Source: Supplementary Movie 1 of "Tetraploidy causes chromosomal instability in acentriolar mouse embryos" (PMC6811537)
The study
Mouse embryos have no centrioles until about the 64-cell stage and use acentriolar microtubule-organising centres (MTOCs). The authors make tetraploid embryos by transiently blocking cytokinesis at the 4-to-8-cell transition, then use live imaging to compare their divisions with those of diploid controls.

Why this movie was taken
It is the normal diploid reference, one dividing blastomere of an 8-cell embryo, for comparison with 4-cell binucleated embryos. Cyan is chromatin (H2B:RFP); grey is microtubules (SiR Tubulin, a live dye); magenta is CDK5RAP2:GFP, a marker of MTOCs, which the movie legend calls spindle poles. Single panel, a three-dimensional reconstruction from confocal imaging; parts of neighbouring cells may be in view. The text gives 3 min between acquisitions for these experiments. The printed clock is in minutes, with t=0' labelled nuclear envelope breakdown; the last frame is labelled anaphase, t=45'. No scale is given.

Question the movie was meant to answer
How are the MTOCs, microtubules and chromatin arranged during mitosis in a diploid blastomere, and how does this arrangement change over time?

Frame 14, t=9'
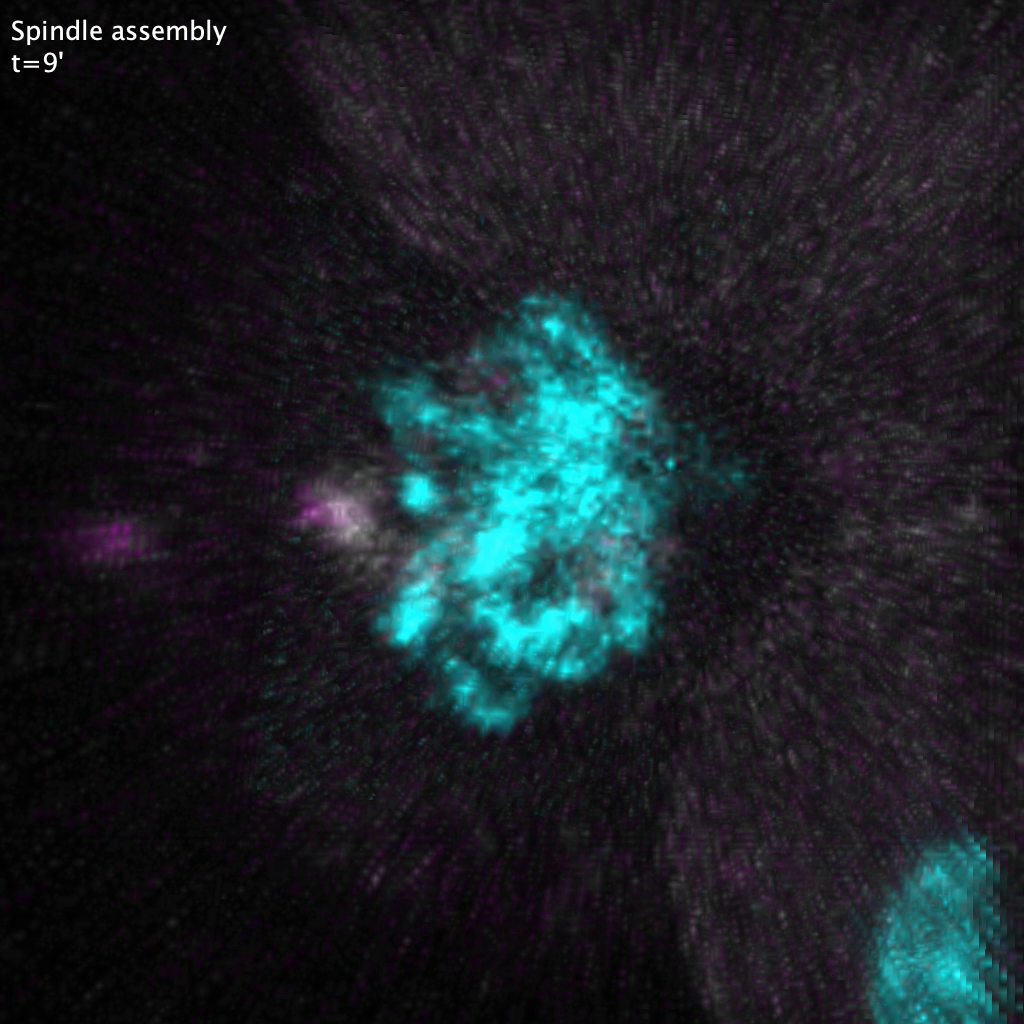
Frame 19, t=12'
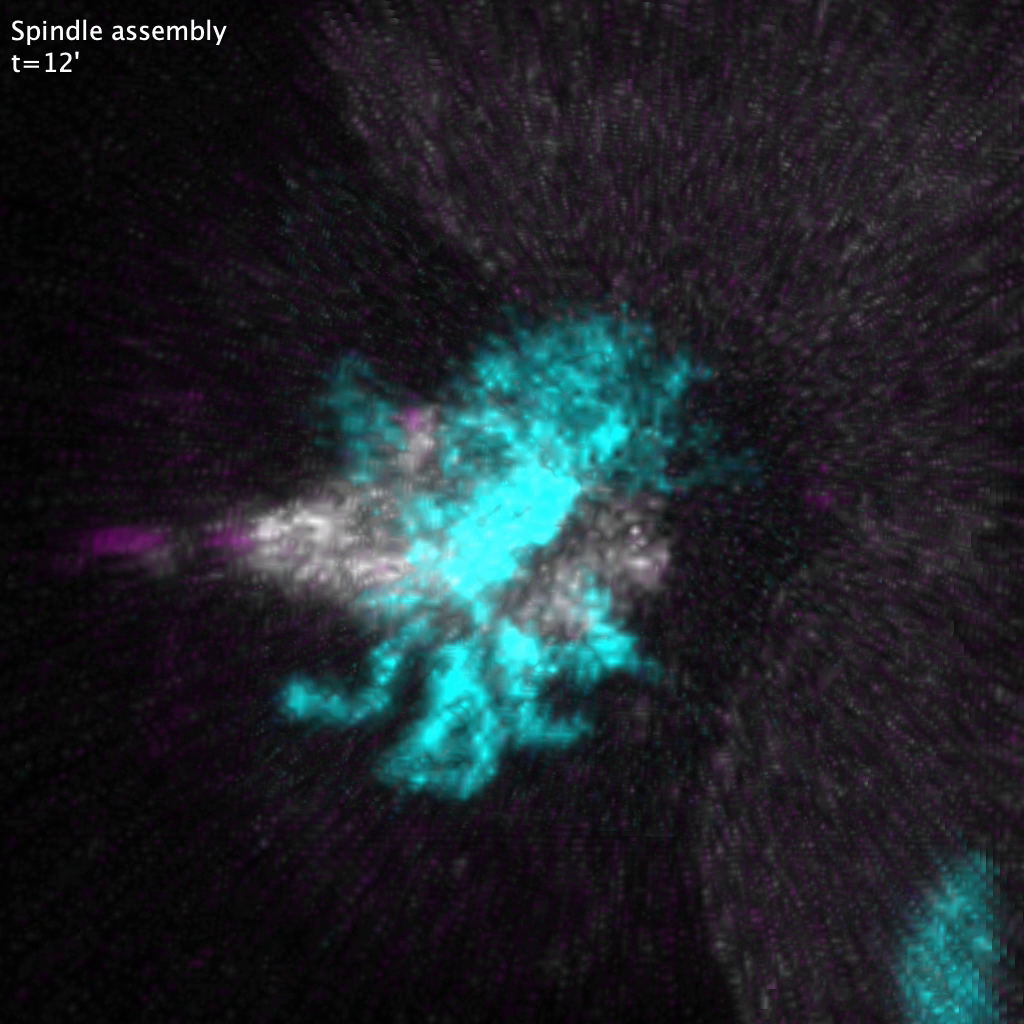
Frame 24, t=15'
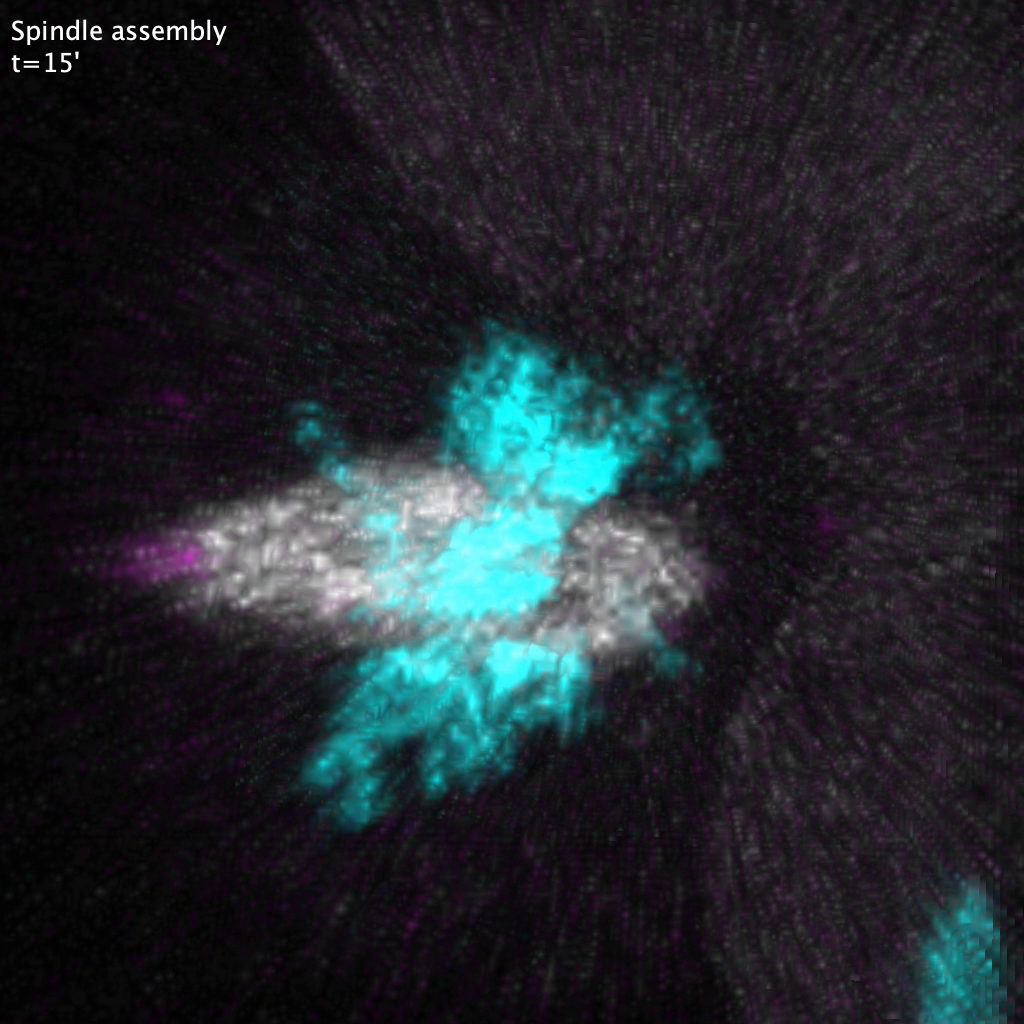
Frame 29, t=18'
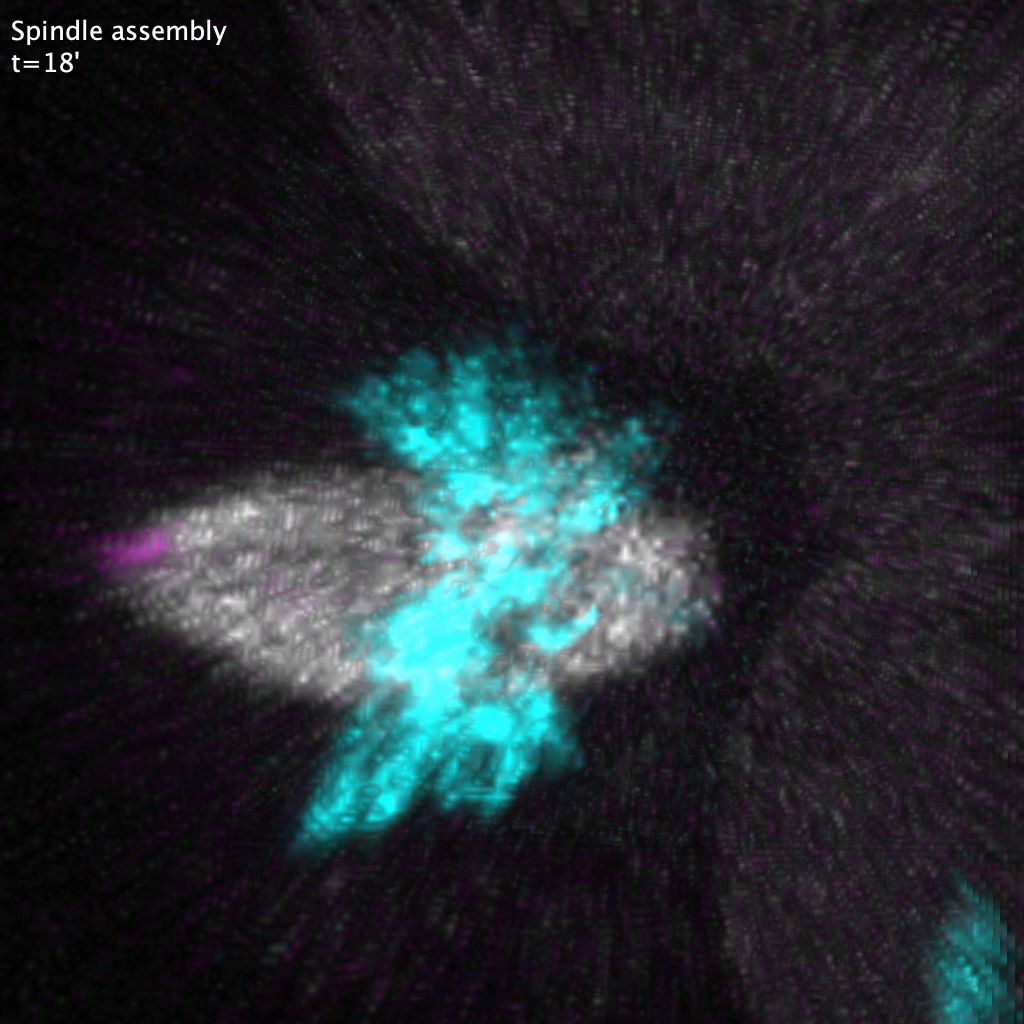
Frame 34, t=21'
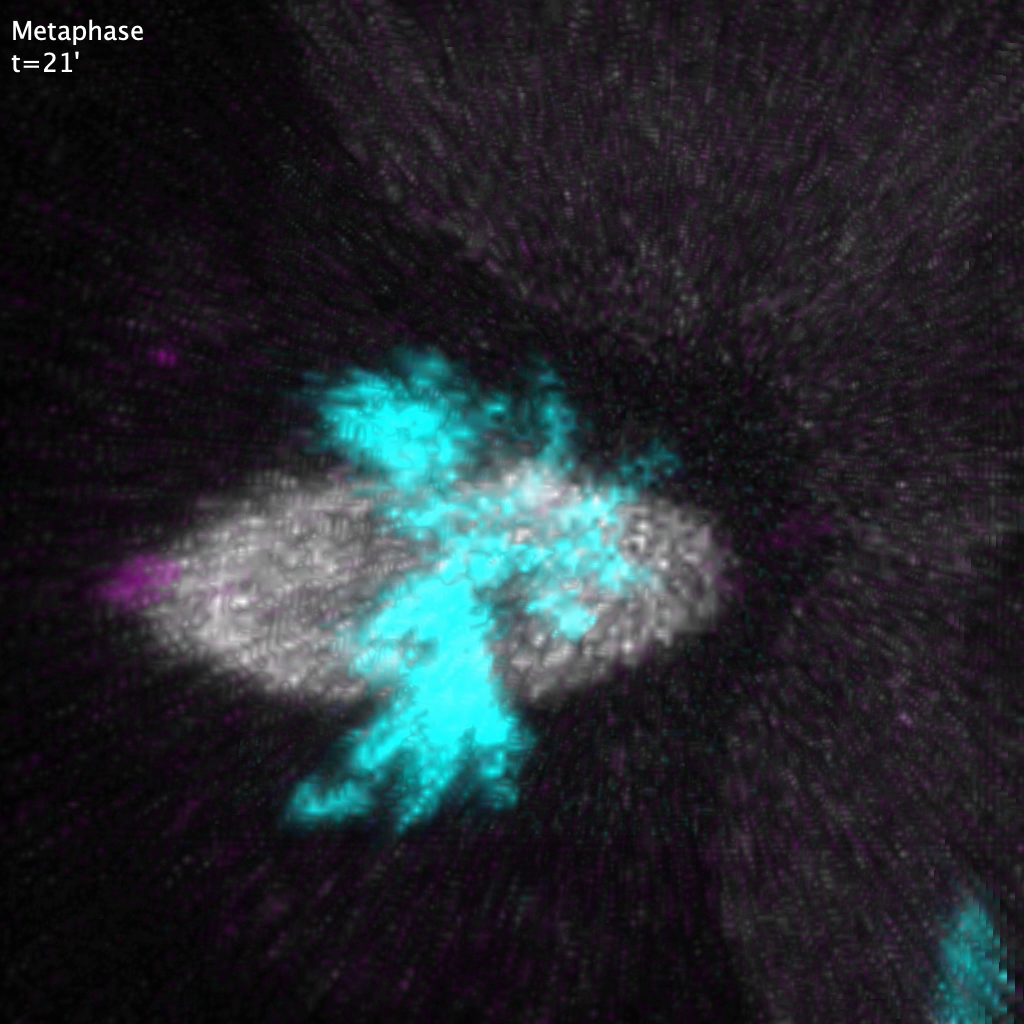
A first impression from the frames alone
A half-spindle grows to full size before clear CDK5RAP2 marks its pole. Frames: tubulin appears on the far side of the chromatin at 9' and forms a broad, blunt array at 12'-24'. Its tip carries at most a haze of CDK5RAP2, and the faint patch beyond it has no visible microtubule link. Foci appear inside this half and at its tip only around 24'-27', and a clear cap forms by 33' as the end tapers. Established: chromatin and augmin pathways can nucleate spindle microtubules without MTOCs. Inference: one diploid spindle may use two routes, an MTOC-led half and a chromatin-led half that acquires pole material later. Caveat: this end may be tilted or deep, which could hide weak MTOCs.

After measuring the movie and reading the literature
Spindle half forms before its pole marker arrives
In the one normal dividing mouse embryo cell filmed here, one half of the chromosome-separating spindle is nearly full length before the pole marker CDK5RAP2 is clear at its tip, an order that the source paper's Figure 2a already pictures; what builds that half was not tested.

What cannot be tested comes first. The movie has no reporter of microtubule nucleation, no second MTOC marker, no perturbation and no original volume. The idea that one half is chromatin-led therefore stays untested, and my own attempt to trace an early minor MTOC across the chromosomes failed its control: peaks as good as those on the path occur near 11-27% of spindle positions.

The observation itself holds in 1 of 1 diploid division filmed. A large CDK5RAP2 focus leads the left half from 3-9'. Tubulin also appears beyond the chromatin on the right at 9-12' and becomes a broad, blunt half-spindle. By 24' that half has 93% of its 33' projected length and its tubulin is at plateau, yet the integrated CDK5RAP2 signal at its tip is no higher than in random cytoplasm from 12' to 24'. It exceeds that level at 27' and is nearly three times it at 33'. 'Full size' is fair at 24' but not at 12-21' (60-80%).

Several results weaken the claim. The brightest point at the tip is slightly above noise from 18'. CDK5RAP2 signal falls to zero as tubulin brightness rises, so the display may hide weak pole material. Still, the right tip was not brighter early than late, and foci are visible inside equally bright tubulin at 24-27'. Movie 2 goes against any general rule: both its spindles have foci near their second poles from 3'. Those cells are binucleated, so they are not a direct control.

The movie also shows other pole material. At 12' a minor focus with its own tubulin spot lies on the first-pole side; a patch lies outside the right tip. From 24' to 33' one focus moves about 165 px toward the right tip and joins the cap. My best account, about 50% likely, is that microtubules from several sources are sorted into the second half and minor MTOC material joins its end later. Where the moving focus comes from is unknown.

The paper says that a new MTOC assembles at nuclear envelope breakdown and that most spindles have one at each pole by metaphase. Its Fig. 2a already pictures this order: the new MTOC lies at the top of the spindle at 9' and 15', the drawn right end is bare, and at 33' the MTOC is there. The nearest outside papers opened describe MTOCs gathering at poles as embryo spindles form and clustering toward one pole at the 8-cell stage. What is left is a measurement in one cell and an open question about where the second pole's material comes from.

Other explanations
1. Two nucleation routes, an MTOC-led half and a chromatin-led half (first reader), 20%. For: tubulin on the far side at 9-12' without marker there. Against: a tubulin-bearing minor MTOC exists by 12', so MTOC-independence is not shown; nothing in the movie reports nucleation.
2. Display or detection limit: weak CDK5RAP2 at the right tip throughout, hidden by depth, noise or bright tubulin, 20% as sole cause. For: M falls to 0 with tubulin brightness; the right cap at its best is about half the left; slight peaks from 18'; early foci in Movie 2. Against: foci seen inside equally bright tubulin at 24-27'; the patch outside the tip was detectable at 12-15'.
3. The patch outside the tip organises the half, 10%. For: present from 12', with foci in that region later. Against: no tubulin at it or linking it in this view.
Tilt may shorten the right half early; it changes lengths, not the order of marker, and cannot be excluded.

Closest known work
PMC6811537 (source, opened): Fig. 2a shows the same order in a diploid 8-cell blastomere. Left as new here: only a measurement in one further movie and the 24-33' movement of a focus.
PMC3898710, Plk4 in mouse embryos, 2013 (passages opened), nearest outside paper: spindles start around chromosomes and MTOCs coalesce at poles as the spindle forms. Differs: zygote and 2-cell data in the passages read, no one-sided delay.
PMC5300053, 2017 (passages opened): at the 8-cell stage MTOCs cluster under the apical domain and eventually form one spindle pole. Same: unequal MTOC supply. Differs: SAS4-EGFP, second half not timed in the passages read.
PMC5797964, 2018 (passages opened): oocyte spindles are bipolar before aMTOCs are sorted and clustered to poles. Differs: meiosis, both poles.
PMC4501430 (search abstract only, not opened): MTOC fragments regroup into two poles in oocytes.
Courtois 2012, cited in PMC5300053, could not be opened, so absence from print is not claimed.

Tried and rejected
The 12'-to-24' link of the minor MTOC was tested and rejected as unproved: 11-27% of spindle positions do as well. Repeated frames are not extra data. Clipping: 0-4% of pixels near the right tip, too little to erase a cap. Early length and area figures in a check failed when chromatin split the spindle mask and were replaced by; a check returned nothing. In a check the 9' right-hand values are unusable (only the left aster passed threshold), and the left-cap fall at 39-42' reflects the tubulin tip moving away from the MTOC. Simple additive display was doubted because M falls with T, although exclusion of cytosol could contribute. No scale is printed, so lengths are in pixels.

